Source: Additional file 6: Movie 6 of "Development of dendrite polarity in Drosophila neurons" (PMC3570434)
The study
The authors film dendritic arborization neurons, sensory neurons lying just under the body surface, in living Drosophila embryos and larvae. They ask how microtubules are oriented in dendrites at successive stages of development.

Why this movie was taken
It is the young larva stage of the series, an animal less than 2 h after hatching. EB1-GFP (shown in grey) is expressed in all neurons with elav-Gal4. It marks the tips of growing, but not shrinking, microtubules as moving bright spots called comets; a comet moving away from the cell body means a plus-end-out microtubule, one moving towards it a minus-end-out microtubule. Very young larvae carried the temperature-sensitive paralytic mutation shi-ts1 and were warmed with an objective heater (36°C is given for late embryos) to reduce movement. Single confocal view, 120 frames; printed clock 0 to 202 s, so about 1.7 s apart. No scale is given. Stars added by the authors mark example comets.

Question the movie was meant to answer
In which direction or directions do growing microtubule ends move in the dendrites at this stage?

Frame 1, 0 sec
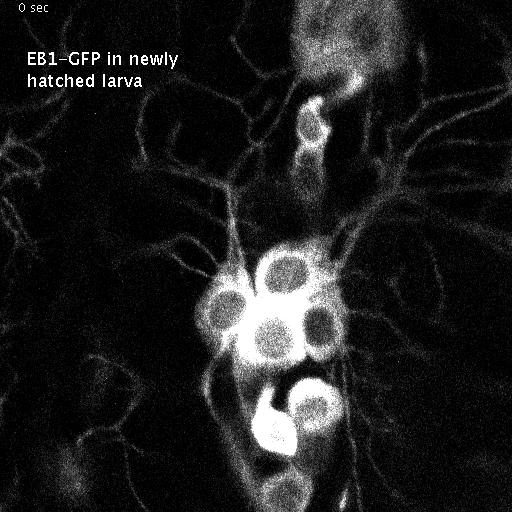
A cluster of sensory neurons, probably dendritic arborization cells with other peripheral neurons among them, lies under the body wall of a larva less than 2 h old. Each cell gathers sensory input through its dendrites and sends an axon to the central nervous system. Microtubules in both act as tracks for motors, so their orientation helps decide which cargo goes where. EB1 binds the stabilizing cap at growing plus ends and falls off behind it as the lattice matures, so a comet's heading reveals its microtubule's polarity. In other work, axons are plus-end-out, mature fly dendrites mostly minus-end-out, and younger dendrites more mixed; this stage tests how far that transition has gone.

The neurons have already built branched arbors: stout trunks leave the crowded cell bodies and divide into thin branches across the neighbouring epidermis. The processes running away on the opposite side of the cluster may include axons. EB1-GFP fills the cytoplasm and is weaker in the nuclei, and the somata are so bright that this soluble pool would hide comets there. The dendrites are dimmer and thin, which suits comet tracking, but one still frame cannot give any microtubule a direction, so polarity remains open.

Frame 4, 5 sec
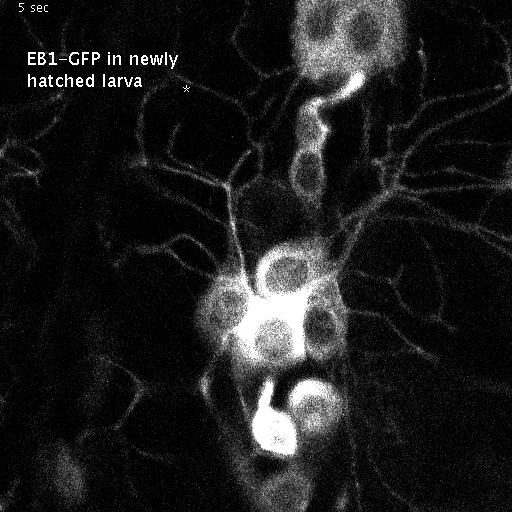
A microtubule near the trunk already hints at its direction. In the arm that leaves the trunk fork toward the large cells, a short EB1-GFP dash slides toward the trunk between 2 and 5 s while the arm stays in place, so this growing end is probably heading for the soma. Four frames are few, and the heading needs following.

The arbor keeps its shape over these 5 s, but the depth of tissue in view changes: the nucleus at one edge of the cluster blurs and its cytoplasm dims, while two nuclei in the large cells beyond the cluster and several fine dendrites sharpen. All these cells shift together within seconds, which points to slight movement of the body wall, perhaps residual muscle activity, or focus drift. It is too fast and too widespread for growth or loss of EB1-GFP, so branches that merely brighten or fade are not evidence of microtubule growth.

The authors' first star marks an example comet beside a thin, distal branch of the arbor, so microtubules there are probably polymerizing far from the soma too.

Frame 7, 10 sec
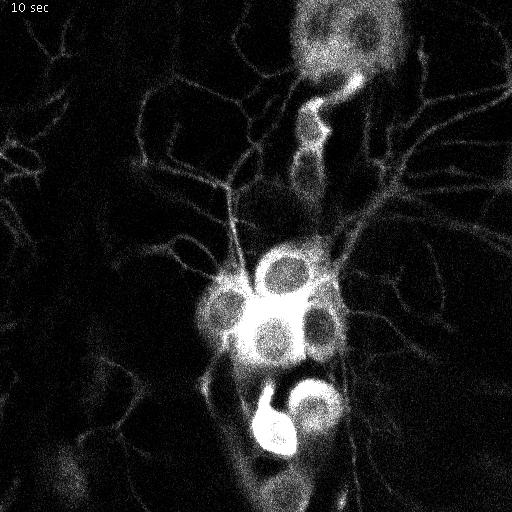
A microtubule in the thin distal branch is growing toward the fork nearer the trunk. The starred EB1-GFP spot stands out from the branch and creeps away from the outer bend from 5 to 10 s, while the branch itself barely shifts, so EB1 is riding a lengthening plus end rather than drifting with the tissue. Closer in, the dash in the arm leading toward the large cells keeps sliding toward the trunk. That arm joins the fork the starred comet is approaching, so both are probably heading for the soma and mark minus-end-out microtubules, the mature dendrite arrangement.

The branches here seem to form a loop, perhaps by crossing in projection, so the starred comet's route to its soma is not certain. Two comets say little about the proportion of each polarity. The body wall has shifted in depth again by 10 s, sharpening the nucleus at the cluster edge and blurring those in the large cells.

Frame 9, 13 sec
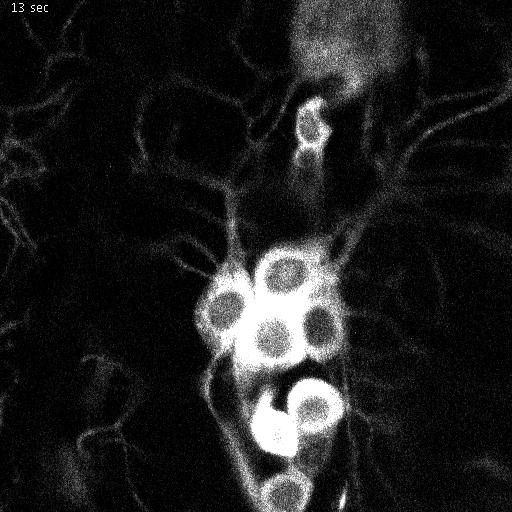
The microtubule in the thin distal branch is still growing at 11 s: the authors star it again, and a faint EB1-GFP spot lies a little farther along, between the outer bend and the fork nearer the trunk. It continues the heading toward that fork. By 13 s the star is gone and the branch is dim.

The larger change is the body wall moving through the focal plane. The dendrites near the cluster blur together, while the somata and the process leaving on the opposite side sharpen and another soma appears beside them. Dendritic arborization neurons spread their dendrites just under the epidermis, so the view has probably slid deeper, toward the cell bodies and perhaps the axons. Dendrites at the far side of the field sharpen instead, suggesting that the wall is tilted or curved. The dimming therefore does not show that polymerization stopped.

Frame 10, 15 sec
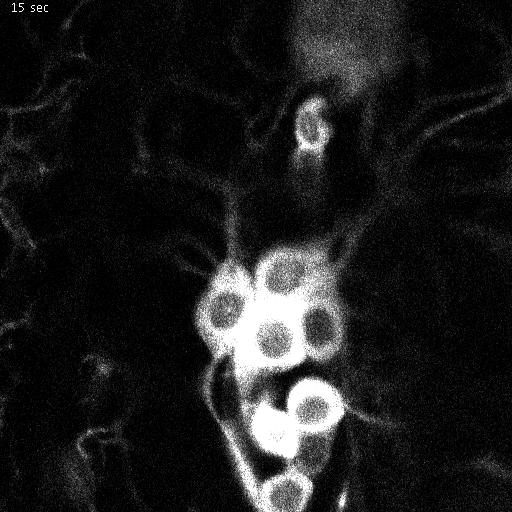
The neurons show no new microtubule heading in these 2 s; the body wall keeps sliding through the focal plane, probably still toward deeper tissue. The dendrites around the cluster fade further, including the looped branch that carried the starred comet, while the process leaving on the opposite side sharpens, as an axon or nerve bundle beneath the arbors might.

The round, bright neuron at that end of the cluster now shows a thin neurite running out from its side, about as long as its soma is wide. Neurites extend over minutes to hours, so this one was almost certainly already there and has come into focus. The fine processes that passed beside this soma at 13 s have faded in exchange, which fits a change of depth. It may be a dendrite, but its identity is uncertain, and no comet stands out in it. The polarity evidence so far remains the early comets, both probably inward.

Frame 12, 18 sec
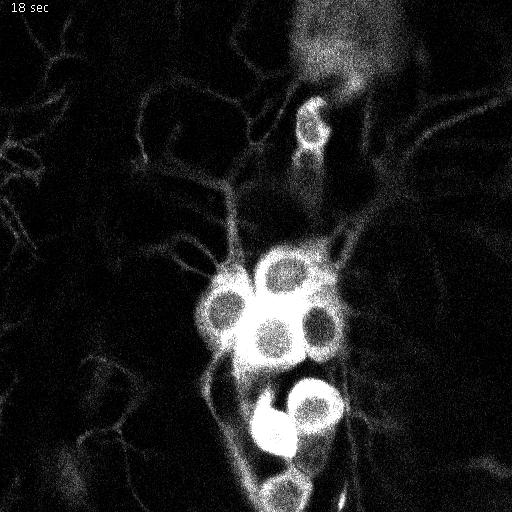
The larva's body wall has moved back, returning the dendrites to the focal plane between 16 and 18 s after little change in the previous second. The looped branch, the paired fine dendrites at the cluster edge and the thin processes beside the round, bright neuron sharpen together, while that neuron's side neurite and the process leaving opposite the arbors fade. This reversal fits residual muscle activity better than steady focal drift, though a focus correction could do the same. It also supports the view that the side neurite was already there: it dims in place, with no sign of pulling back.

The arbor reappears with the same layout, so its dendrites were hidden rather than lost. The trunk now visibly divides into two arms, and the loop seems to meet both. The route to the soma is therefore still ambiguous, and the earlier inward heading stays probable. No comet can be followed through this refocusing, so it adds no new polarity evidence.

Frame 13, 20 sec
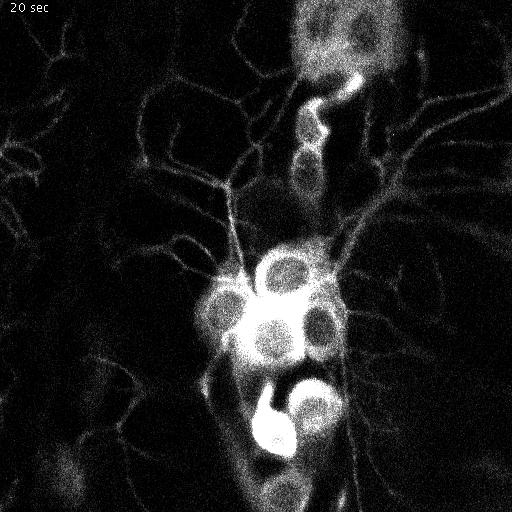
The body wall keeps bringing the superficial layer into focus, so more of the existing arbor appears within 2 s, too fast for dendrites to have grown. On the cluster flank that looked almost bare at 18 s, several fine branches now leave the somata and a long thin process beside them. The thick trunk on that side and its branches sharpen too, while the process opposite the arbors blurs. The large cells' two nuclei return as well, continuing the reversal toward the skin.

The trunk carrying the looped branch can now be followed into the cleft between two somata, so its proximal end is clearer. Near its fork, however, fine branches run side by side and enclose a small second loop. They could be crossing or adjacent dendrites, perhaps from different neurons, so the first comet's route to its soma remains uncertain. Bright points sharpen along several branches, but none can be tracked through the refocusing, so polarity gains no new evidence.

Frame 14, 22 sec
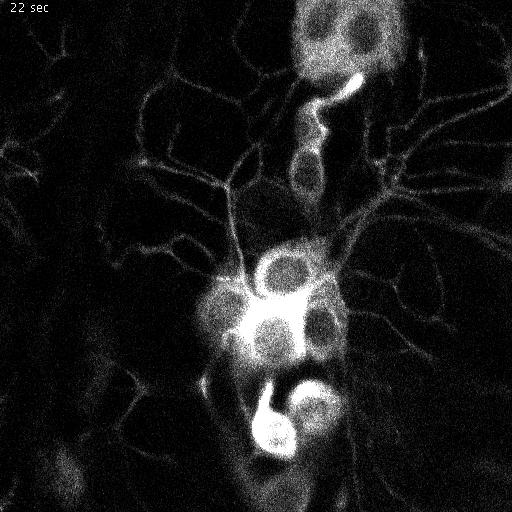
The body wall is still settling through the focal plane, but unevenly, so the same dendrites are seen at a slightly different level and no microtubule reveals a new heading. Around the thick trunk, what was haze at 20 s resolves into separate branches fanning over the epidermis, and the large cells' nuclei become crisper. Meanwhile the long thin process beside the cluster and the fine branches near its far end fade, as do some processes across the field. Opposite changes within 2 s fit a tilting or curved body wall, not growth and loss of branches.

The trunk's fork now seems to receive two processes from the cluster side, which could be neighbouring dendrites meeting or crossing, so a comet there would need a traced route to its soma. In the flask-shaped neuron, a faintly darker interior appears, probably the nucleus entering focus. Its single stout process would suit an external sensory neuron, though shape alone cannot identify it.

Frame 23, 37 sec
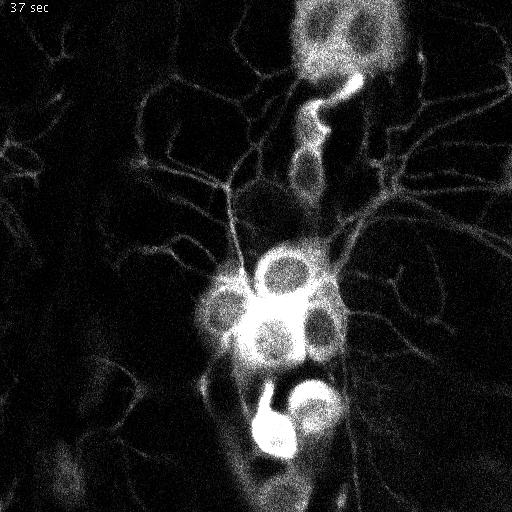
With the body wall steady, many growing microtubules can now be followed, and most head for the cell bodies. On the far side of the cluster, EB1-GFP comets run along the fan of thin dendrites into the thick trunk, all inward. In the looped arbor, a bright comet descends the arm leading toward the large cells to the trunk fork. Typical comets cover about one soma width per minute. Since these dendrites feed trunks that reach the cluster, their microtubules are probably minus-end-out.

A minority grow the other way. In the distal limb where the first starred comet moved toward the fork, a spot now creeps back toward the outer bend, so this thin limb probably holds microtubules of both orientations, unless two neurites lie together there. The authors' star, from 23 to 30 s, marks another in the faint arch between the trunk and the arm; its spot, clearest near 28 s, moves from the trunk side outward. If the arch arises at the trunk, this microtubule is plus-end-out; if it belongs to the arm or a crossing dendrite, the reading could reverse. A third spot probably leaves the fork along the opposite arm. Mixed polarity, strongly inward-biased, therefore fits this young arbor.

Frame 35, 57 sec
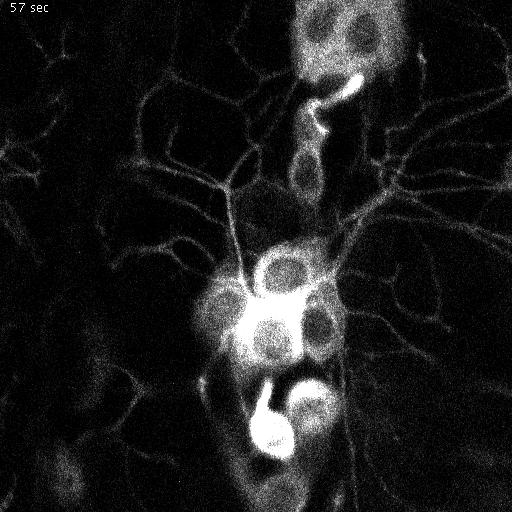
Most microtubule plus ends keep growing toward the somata. In the fan of dendrites, comets travel steadily inward along the long branches, and in the looped arbor the comet in the arm leading toward the large cells approaches the trunk fork as others follow it down. The opposite pair of headings persists: the comet in the distal limb continues toward the outer bend, and another spot probably moves along the arch away from the trunk. A mixed array biased to minus-end-out explains this better than either uniform orientation.

The body wall drifts slowly deeper until about 51 s, then steps back toward the skin by 53 s, blurring the soma on one flank of the cluster. A strand at the base of the thick trunk can now be followed along the edge of the soma on the opposite flank into the gap beside the brightest cell, so at least one of the trunk's dendrites may arise there. At 54 s a bright point stands out at this base. It may be a growing end leaving the soma, but it has moved too little by 57 s to give a direction.

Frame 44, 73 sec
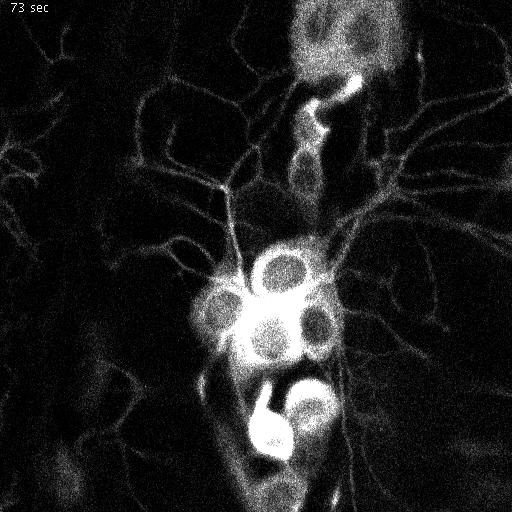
A growing microtubule probably leaves the soma along the base of the thick trunk: the EB1-GFP point seen there at 54 s moves up the strand over these 16 s, covering more than half a soma width, which marks a plus-end-out microtubule if the strand belongs to that soma. It is the exception. Comets farther out in the same trunk and in its fan of dendrites still head inward, so trunk and branches together carry both orientations, perhaps in separate dendrites bundled side by side. In the looped arbor, a comet probably runs down the trunk into the cleft between somata (60 to 70 s), and others advance down both arms toward the fork.

The body wall drifts slowly deeper: the flank soma regains a crisper nucleus while the large cells' nuclei blur. Beside the long thin process along the cluster, a second fine neurite becomes clearer and was probably already there.

The flask-shaped neuron's stout process now shows a rounded, dimmer-centred compartment above a narrow waist. This could be a swollen dendrite or a second small cell, so the external sensory identification is weaker.

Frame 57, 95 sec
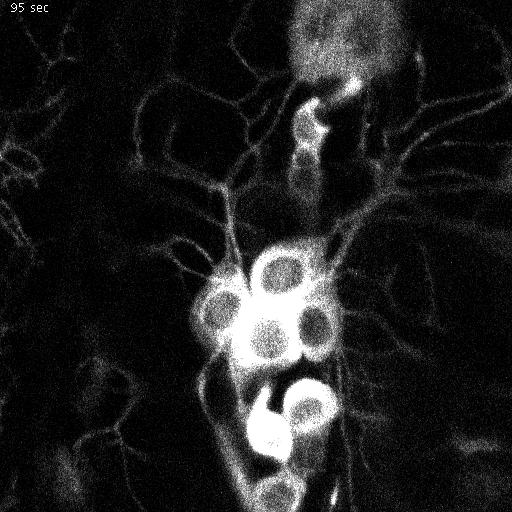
Microtubules continue to grow mostly toward the somata. In the fan, one comet advances along a thin side branch and others along the long dendrite and the thick trunk, all inward; in the looped arbor, one creeps down the arm leading toward the large cells and others enter this arm from its distal end. The outward comet at the base of the thick trunk can be followed to about 80 s, then is lost among overlapping strands. The minus-end-out majority therefore holds in two arbors on opposite sides of the cluster.

The body wall drifts slowly deeper: the large cells' nuclei fade while the round neuron and the soma beyond it sharpen. This view helps identify a possible axon. A process can be followed from the edge of the flank soma, around a bend, into the thicker bundle running away from the arbors, as expected of an axon joining a nerve. The bright patch at its bend stays in place, so it is not a moving comet.

At the base of the looped arbor's trunk, two strands separate, one toward the flank soma and one into the cleft, so dendrites of two neurons may run together here.

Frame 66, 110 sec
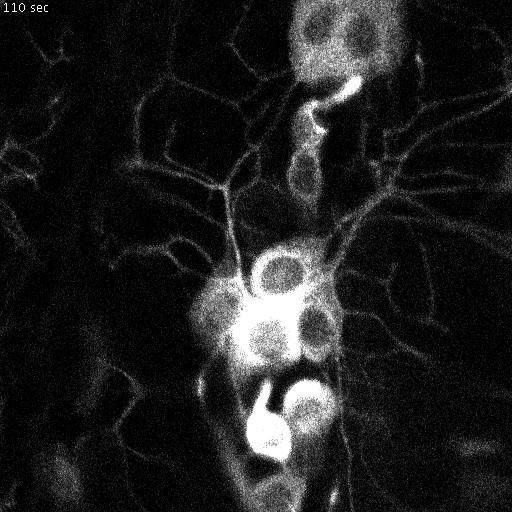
A bright growing microtubule end runs down a long dendrite of the fan toward the thick trunk. Its EB1-GFP comet is distinct from the branch at 95 s, and the authors star it from 96 to 106 s. It covers about two-thirds of a soma width in 15 s, roughly twice as fast as most comets here, and reaches the junction where a thin side branch joins. The dendrite hardly moves, so this is plus-end growth toward the soma along a traceable route, which marks a minus-end-out microtubule. Other comets in this arbor and in the looped arbor's arm also head inward, so it is a clear example of the majority rather than a lone case.

The body wall slides deeper until about 106 s, then returns toward the skin by 110 s: the large cells' nuclei and fine dendrites sharpen as the flank soma blurs. The flask-shaped neuron gains a clearer nucleus, and the compartment above it now leads into a curved process continuous with the bright rod beside the large cells. This again suits an external sensory dendrite, although a second small cell remains possible.

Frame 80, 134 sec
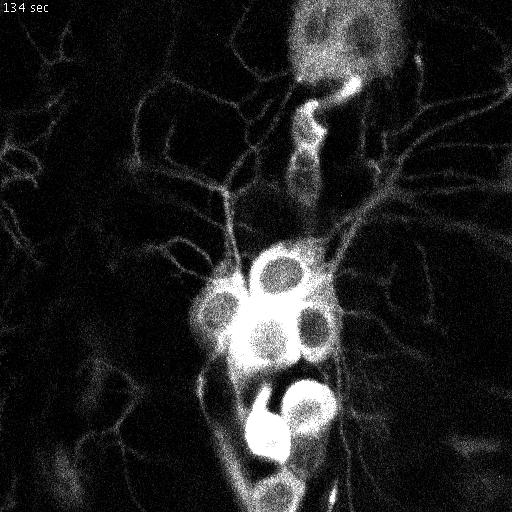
Growing microtubule ends keep moving inward along the fan's long dendrite and its thin side branch. In the looped arbor, comets descend both arms toward the trunk fork. The thin arch is different: one spot probably moves from it toward the arm and another back toward the trunk, so opposed microtubules seem to lie within this one process, whichever end is nearer the soma. That keeps the mixed reading even though the arch's parent is unknown; two neurites lying together would be the alternative.

The body wall drifts gradually deeper again. The flank soma's nucleus clears as the large cells' nuclei dim, the same pairing as before. This level strengthens the case for an axon: the process from the base of the flank soma runs as a thin, continuous line around its bend and into the bundle leaving opposite the arbors. No comet in it can be followed to test for axon-like, plus-end-out polarity.

Above the flask-shaped neuron's waist, the compartment shows a bright rim around a dimmer centre, much like a nucleus within cytoplasm, so a second small cell looks more likely than a swollen dendrite.

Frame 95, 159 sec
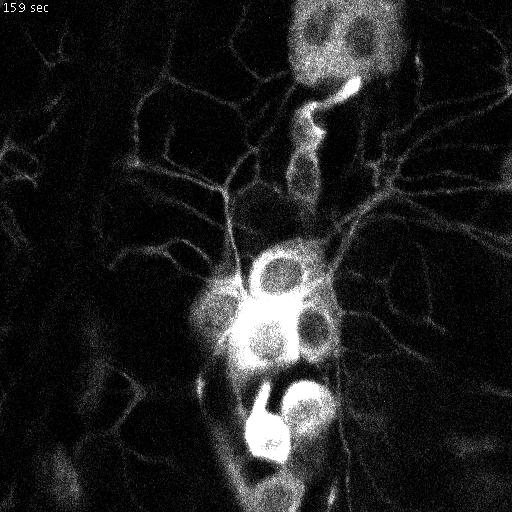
Microtubules go on growing toward the somata. In the fan, a comet passes the fork of a distal branch and continues inward, another finishes its run along the thin side branch, and the long dendrite carries further inward comets; in the looped arbor, a new comet starts down the arm leading toward the large cells. No outward comet stands out in these 25 s, in keeping with a minority population.

The body wall moves in steps: it drifts deeper until about 146 s, jumps back toward the skin, deepens once more, then shifts skinward again near 159 s. With this last step the flank soma's nucleus blurs, the presumed axon thins to its fixed bright patch at the bend, and the large cells' nuclei sharpen. Fine dendrites beside the cluster seem to reach farther, but many branches sharpen together, so they have come into focus rather than grown.

The thick trunk now looks like at least two dendrites running close together: one heads straight for the top of the cluster, while the other curves down along its edge. Both lead to somata, so the inward, minus-end-out reading holds, although the parent neurons are unknown.

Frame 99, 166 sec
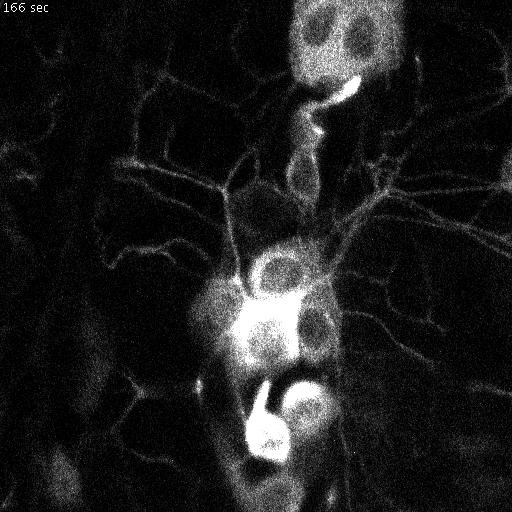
The growing end in the looped arbor's arm is still moving toward the trunk, and comets in a distal fan branch probably keep heading inward, so the body-wall shift in these 7 s hides part of the arbor without changing the microtubules' direction. The larva's body wall steps a little toward the skin, mostly between 163 and 164 s. The flank soma softens into haze, and a Y-shaped dendrite beyond it sharpens along with the fine branches nearer the trunk. Dendrites farther up both sides fade, as expected of a tilted or curved wall. This step is too abrupt for branch growth or loss.

The shift weakens the axon identification. As the process leaving the flank soma blurs, its fixed bright patch shrinks to a compact spot, and a faint thread now seems to join it to the Y-shaped dendrite. The patch may therefore be a neurite climbing steeply through the focal plane to branch beneath the epidermis, so part of the presumed axon could be a dendrite; two processes overlapping there remain possible. Either way, this stationary spot is not a growing plus end.

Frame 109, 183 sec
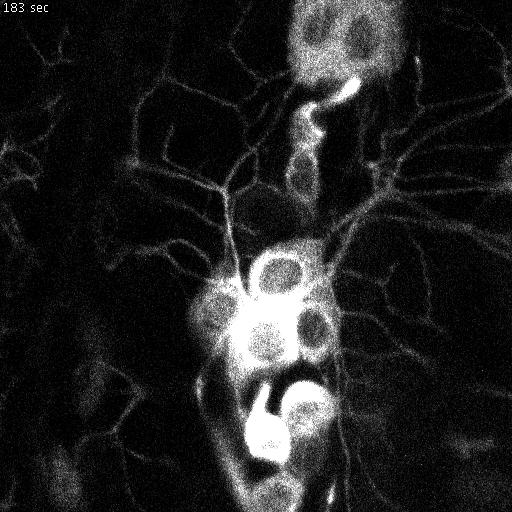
The comet in the looped arbor's arm nears the trunk fork by about 176 s, and slower comets continue inward in the fan and in the branch above the loop. Their headings match the earlier minus-end-out majority, and because that arm runs straight into the trunk, this is one of the easier routes to trace toward a soma. In the arch, a spot probably sets out again from the trunk side, keeping an opposed minority in view.

The body wall stays nearly still until about 180 s, then shifts deeper within a few seconds: the flank soma regains its nucleus as the large cells' nuclei soften. Distant branches on both sides sharpen too, as expected of a tilted or curved wall; this is too abrupt and widespread for growth.

The paired fine dendrites beside the cluster now reach the top of the flank soma, a likely parent. The fixed patch at the bend again lengthens into a process between the flank soma and the bundle, while the thread toward the Y-shaped dendrite fades. This favours a passing axon but does not exclude a climbing dendrite.

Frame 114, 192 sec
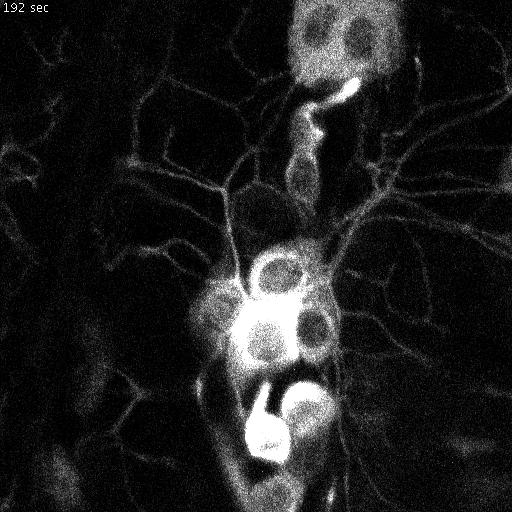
Two growing ends can be followed toward the cell bodies despite another excursion of the body wall. In the fan, a bright comet rounds the corner of a distal branch and moves inward between 188 and 192 s; in the looped arbor, a spot advances along the arm opposite the large cells toward the trunk fork. These comets travel along their branches, unlike points that only sharpen in place, and add to the minus-end-out majority.

The flank soma's nucleus and the process at its base are clearest near 186 s. From 188 s they fade while the large cells' two nuclei and several fine dendrites sharpen, so the wall probably dips deeper, then returns toward the skin. A quick reversal fits residual muscle movement in an incompletely paralysed larva better than steady drift, although refocusing could look similar.

The presumed axon again follows depth: it fills out at the deeper level, then thins to its fixed bright patch at the bend. By 192 s there is only a hint of the thread toward the Y-shaped dendrite, so an axon passing near an unrelated dendrite and a climbing dendrite both remain possible.

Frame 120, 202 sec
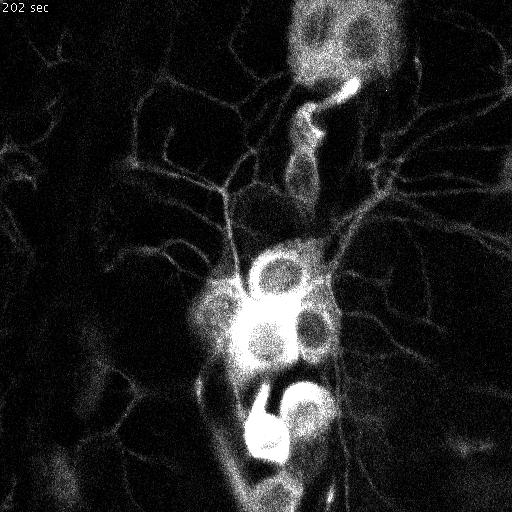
The neurons end the movie with the same branching pattern and with microtubules still growing. A comet continues along the arm opposite the large cells toward the trunk fork, and another moves inward in a distal fan branch. In the thin arch, a faint spot probably keeps moving away from the trunk. The body wall is almost still, and the bright patch at the bend of the presumed axon stays fixed.

The arch borders a faintly hazy, rounded area, perhaps a dim cell out of focus. It may follow that cell's edge, which leaves its origin, and so the polarity of its individual microtubules, unsettled.

Over the 202 s, most traceable plus ends moved toward the somata, in arbors on both sides of the cluster. A few moved away: in the distal limb of the loop, in the arch, in one arm, and at the base of the thick trunk. Young dendrites here therefore look mixed but already mostly minus-end-out, as expected if the array matures gradually (PMC7394546). Overlapping neurites and focus shifts prevent an exact proportion.

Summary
Sensory neurons under the body wall of a newly hatched larva extend branched dendrites across the epidermis. Microtubules in these dendrites are tracks for motors, and EB1-GFP marks their growing plus ends, so comet heading reveals polarity. The arbor was already built at 0 s and kept its layout to 202 s, with no branch growth or loss that could be separated from changes of focus.

Microtubules grew throughout. Comets ran inward along the fan of dendrites and the looped arbor on opposite sides of the cluster, typically about one soma width per minute; a bright example crossed a long dendrite at 95–110 s. A few ran outward: toward the outer bend of the loop (about 20–60 s), along a thin arch (23–30 s and probably later), along one arm (about 25–49 s), and up the base of the thick trunk (about 53–80 s).

Body-wall movement or focus drift caused most other changes. Dendrites faded by about 15 s and returned from 18 s, and smaller excursions followed, including steps near 108, 147, 159 and 180–192 s. The quick reversals suggest residual muscle activity despite the paralysis.

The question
Both directions, with a strong bias toward the cell body. In five dendrites of the fan, roughly 25 clear tracks all headed inward, along routes that join a trunk reaching the cluster; the arm of the looped arbor leading toward the large cells was likewise inward. These mark minus-end-out microtubules. A minority grew outward. The distal limb of the loop carried comets in opposite directions at different times, so both polarities probably coexist in one thin process, unless two neurites lie together there. The arch also carried both, but its parent is unknown. This fits dendrites that become progressively more minus-end-out, with a clear majority by two days after hatching (PMC7394546). The outward share cannot be given exactly, because neurites overlap, focus shifts and bright somata hide comets. The presumed axon gave no traceable comet.

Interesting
1. Outward comets may be confined to certain places. None was clear in the fan's five dendrites, yet one left the base of their thick trunk (about 53–80 s), and the loop and arch carried others. Plus ends entering from the soma may be stopped or turned before reaching the branches; alternatively the trunk bundles dendrites of two neurons, as its separate strands at 159 s suggest. Sure of the inward bias, unsure of the cause. Single-neuron labelling with z-stacks, and the same imaging with kinesin-2 reduced, would test this.

2. EB1-GFP differs strongly between neighbouring somata: the central cells and the small club-shaped cell below them far outshine the flank cell, even when its nucleus is sharp (18 s). In the companion late-embryo movie the authors call the central bright cells ciliated sensory neurons, so cell type may explain part of it; driver strength or depth could add to it. Sure of the difference, not its cause. Co-expressing a second fluorescent protein and comparing endogenously tagged EB1 would help.

3. Large cells with two nuclei carry dim EB1-GFP, and a bright rod from a chain of two small cells ends beside them (57 s). They may be support cells of an external sensory organ, with elav-Gal4 acting outside neurons. This is a guess. Membrane, neuronal and support-cell markers would test it.

